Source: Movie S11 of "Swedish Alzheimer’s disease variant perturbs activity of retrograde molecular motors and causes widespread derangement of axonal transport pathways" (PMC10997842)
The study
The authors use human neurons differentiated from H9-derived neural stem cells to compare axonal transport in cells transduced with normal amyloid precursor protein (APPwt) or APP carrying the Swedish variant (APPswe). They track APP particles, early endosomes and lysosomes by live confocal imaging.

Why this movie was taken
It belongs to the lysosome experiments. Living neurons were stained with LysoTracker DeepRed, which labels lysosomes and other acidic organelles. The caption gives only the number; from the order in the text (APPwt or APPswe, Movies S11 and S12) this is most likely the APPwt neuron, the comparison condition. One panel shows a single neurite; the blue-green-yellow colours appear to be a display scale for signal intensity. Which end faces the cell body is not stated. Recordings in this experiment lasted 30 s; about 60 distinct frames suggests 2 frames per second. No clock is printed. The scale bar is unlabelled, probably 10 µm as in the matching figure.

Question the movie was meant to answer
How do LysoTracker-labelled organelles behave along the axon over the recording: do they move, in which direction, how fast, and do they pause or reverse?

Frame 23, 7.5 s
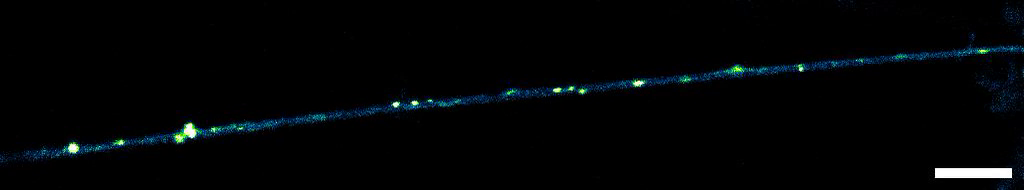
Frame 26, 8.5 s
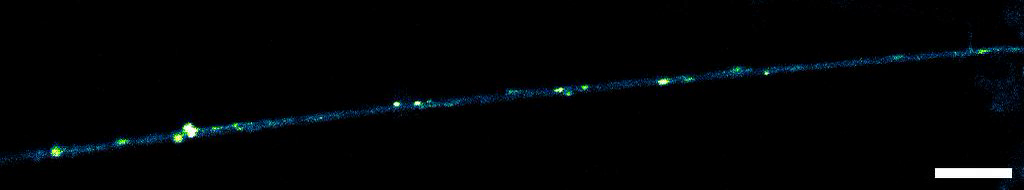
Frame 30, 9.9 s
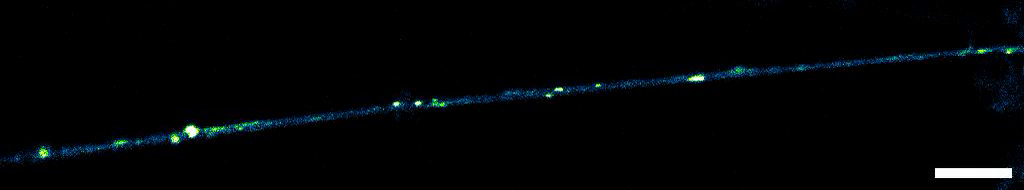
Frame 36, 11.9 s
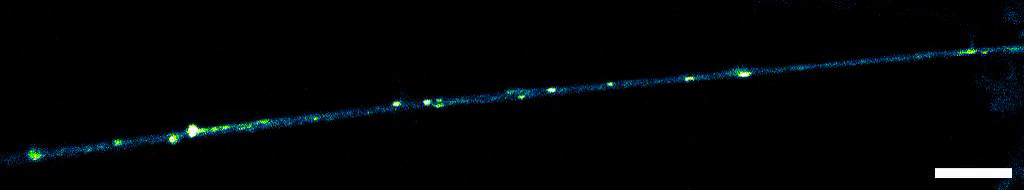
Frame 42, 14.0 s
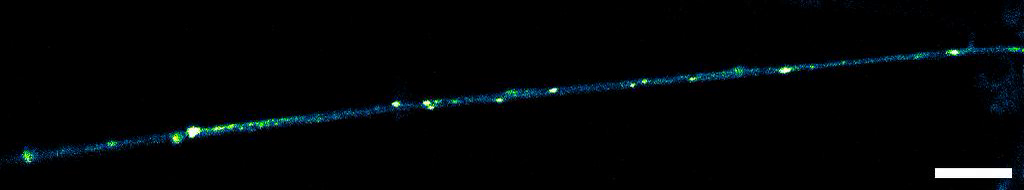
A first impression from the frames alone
A streak of LysoTracker signal grows out of the cluster side after the cluster compacts. Seen: at the start this stretch holds only one or two dim spots. From about 7-9 s a nearly continuous, uneven streak appears next to the cluster's brightest member. It is longest and strongest around 11-16 s, then breaks into separate dim spots by about 19-22 s. The notes treat the cluster as parked and do not explain the streak. Known: lysosomes can form thin tubules and re-form small lysosomes from them. Inference: this could be a tubule drawn along microtubules that then breaks up, a train of small acidic organelles released from the cluster, or out-of-focus organelles entering focus. A long acidic tubule or released train in an axon would recast the cluster as a source rather than a depot.

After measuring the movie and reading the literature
Apparent lysosome tubule: likely moving specks plus brightening
In one movie of a human nerve fibre, a glowing streak that seems to grow out of a lysosome cluster is best read as at least two faint acidic specks moving outward among slower ones, during a brightening that also affects debris outside the fibre.

Two needed tests fell short. The cause of the brightening could not be established, and whether the cluster loses material could not be measured because it is saturated. What follows concerns one event in one axon.

Seen: on the distal side of the cluster (left is proximal) the axon is dim for about 6 s, then brightens into a patchy line on its upper edge, strongest at about 12-16 s. It later shows separate spots, but the overall signal stays high, so the described break-up is only partly there.

A tubule pulled from the cluster should give one front starting at the cluster. The kymograph shows separate traces: two clear distal ones, at 1.18 and about 1.05 um/s, and several slow or static spots. The first appears about 5 um from the cluster. The search recovers a known bright mover, and empty shaft gives weaker contrast. None of the mirror-direction lines in the same stretch was as strong (0 of 2350 and 0 of 1428). Against this, the second trace loses to a static spot over its full length, and an automatic count favours distal motion only modestly (8 to 3 on the upper edge at the strict setting, 12 to 10 at the loosest) and overcalls in control shaft. I therefore claim two movers, not a train.

The continuity of the streak is partly shared brightening: debris outside the axon steps up at the same time and reaches 1.8-fold, leaving about a 1.3-fold local excess. I first took this for refocusing. The test did not support that: shaft width hardly changes, debris does not sharpen, and three of four static spots do not brighten, which also argues against a simple gain change. Two other movies brighten overall as well. Its cause is untested.

Release from the cluster stays possible. A spot and a slow distal segment start at its edge at about 4-11 s, and the second mover begins near them. But dim material was there at the start and total signal grows.

The paper reports only tracked-spot statistics (Fig. 7; text); Fig. 8 and Fig. S10 add nothing on this. Four other movies show no repeat, but only one is LysoTracker and it is too crowded. Bidirectional and stationary acidic organelles in human axons are standard (PMC10576257), and tubules over 5 um were very rare in starved fibroblasts.

Verdict: a real appearance, most likely ordinary distal-moving organelles seen during an unexplained brightening; tubule growth is not supported. Unsaturated z-stacks with a membrane marker would settle cluster release.

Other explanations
1. Carriers released from the cluster: about 18%. For: a spot leaves x 205-213 at about 4-7 s, the line count finds a slow distal segment from x 206 at 6-11 s, and B begins near there. Against: dim signal already at x 205-240 at time 0; A not traceable to the cluster; cluster saturated; total signal at x 160-390 rises from about 105 to 155-160 instead of being conserved.
2. One tubule drawn from the cluster that later fragments: about 5%. For: narrow one-edge streak touching the cluster, frames 37-47. Against: no continuous front. Not excluded by resolution.
3. Brightening or refocusing alone: about 5%. For: debris. Against: ridges A and B, and a 1.3x remaining excess.
4. Leaked dye diffusing: about 2%. Against: granular and on one edge.

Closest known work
Nearest: PMC10576257 (opened, passages): LAMP1-GFP and LysoBrite organelles in axons of human iPSC neurons by kymograph, moving both ways with a stationary fraction. Same: ordinary behaviour that explains the ridges. Left as new: only the impression of a streak beside a cluster, in one event.
PMC11156585 (opened, passages): anterograde lysosome-related vesicles generally smaller and less acidic; fits dim distal carriers. No cluster release in passages read.
PMC8302662 (opened, passages): kinesin-1-powered lysosome fission before axon entry; in the soma, not mid-axon.
PMC11188082 (opened, passages): LRRK2-driven tubules from damaged lysosomes sorted into mobile vesicles; no axonal case in passages read.
PMC8632344 (opened, passages): LAMP1 tubules in starved fibroblasts, over 5 um very rare.
PMC8748971 (opened, passages): lysosome-filled swellings in JIP3-null human axons form and resolve over hours.

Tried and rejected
Ridge tracking was captured by the cluster and failed its own controls; discarded. First fast-mover control was misplaced; replaced. Velocity spectrum peaks at 0.26 and 1.05 um/s, but creeping spots contribute. Half-rise time by position is not monotonic, so gives no single front. Automatic line count overcalls in control shaft and is not used to claim a number beyond A and B. Focus test did not support refocusing, so my earlier reading of the brightening as a focus shift was dropped. Signal loss from the cluster could not be measured (saturation). Resolving a tubule from a train needs super-resolution and a z-stack and could not be run.

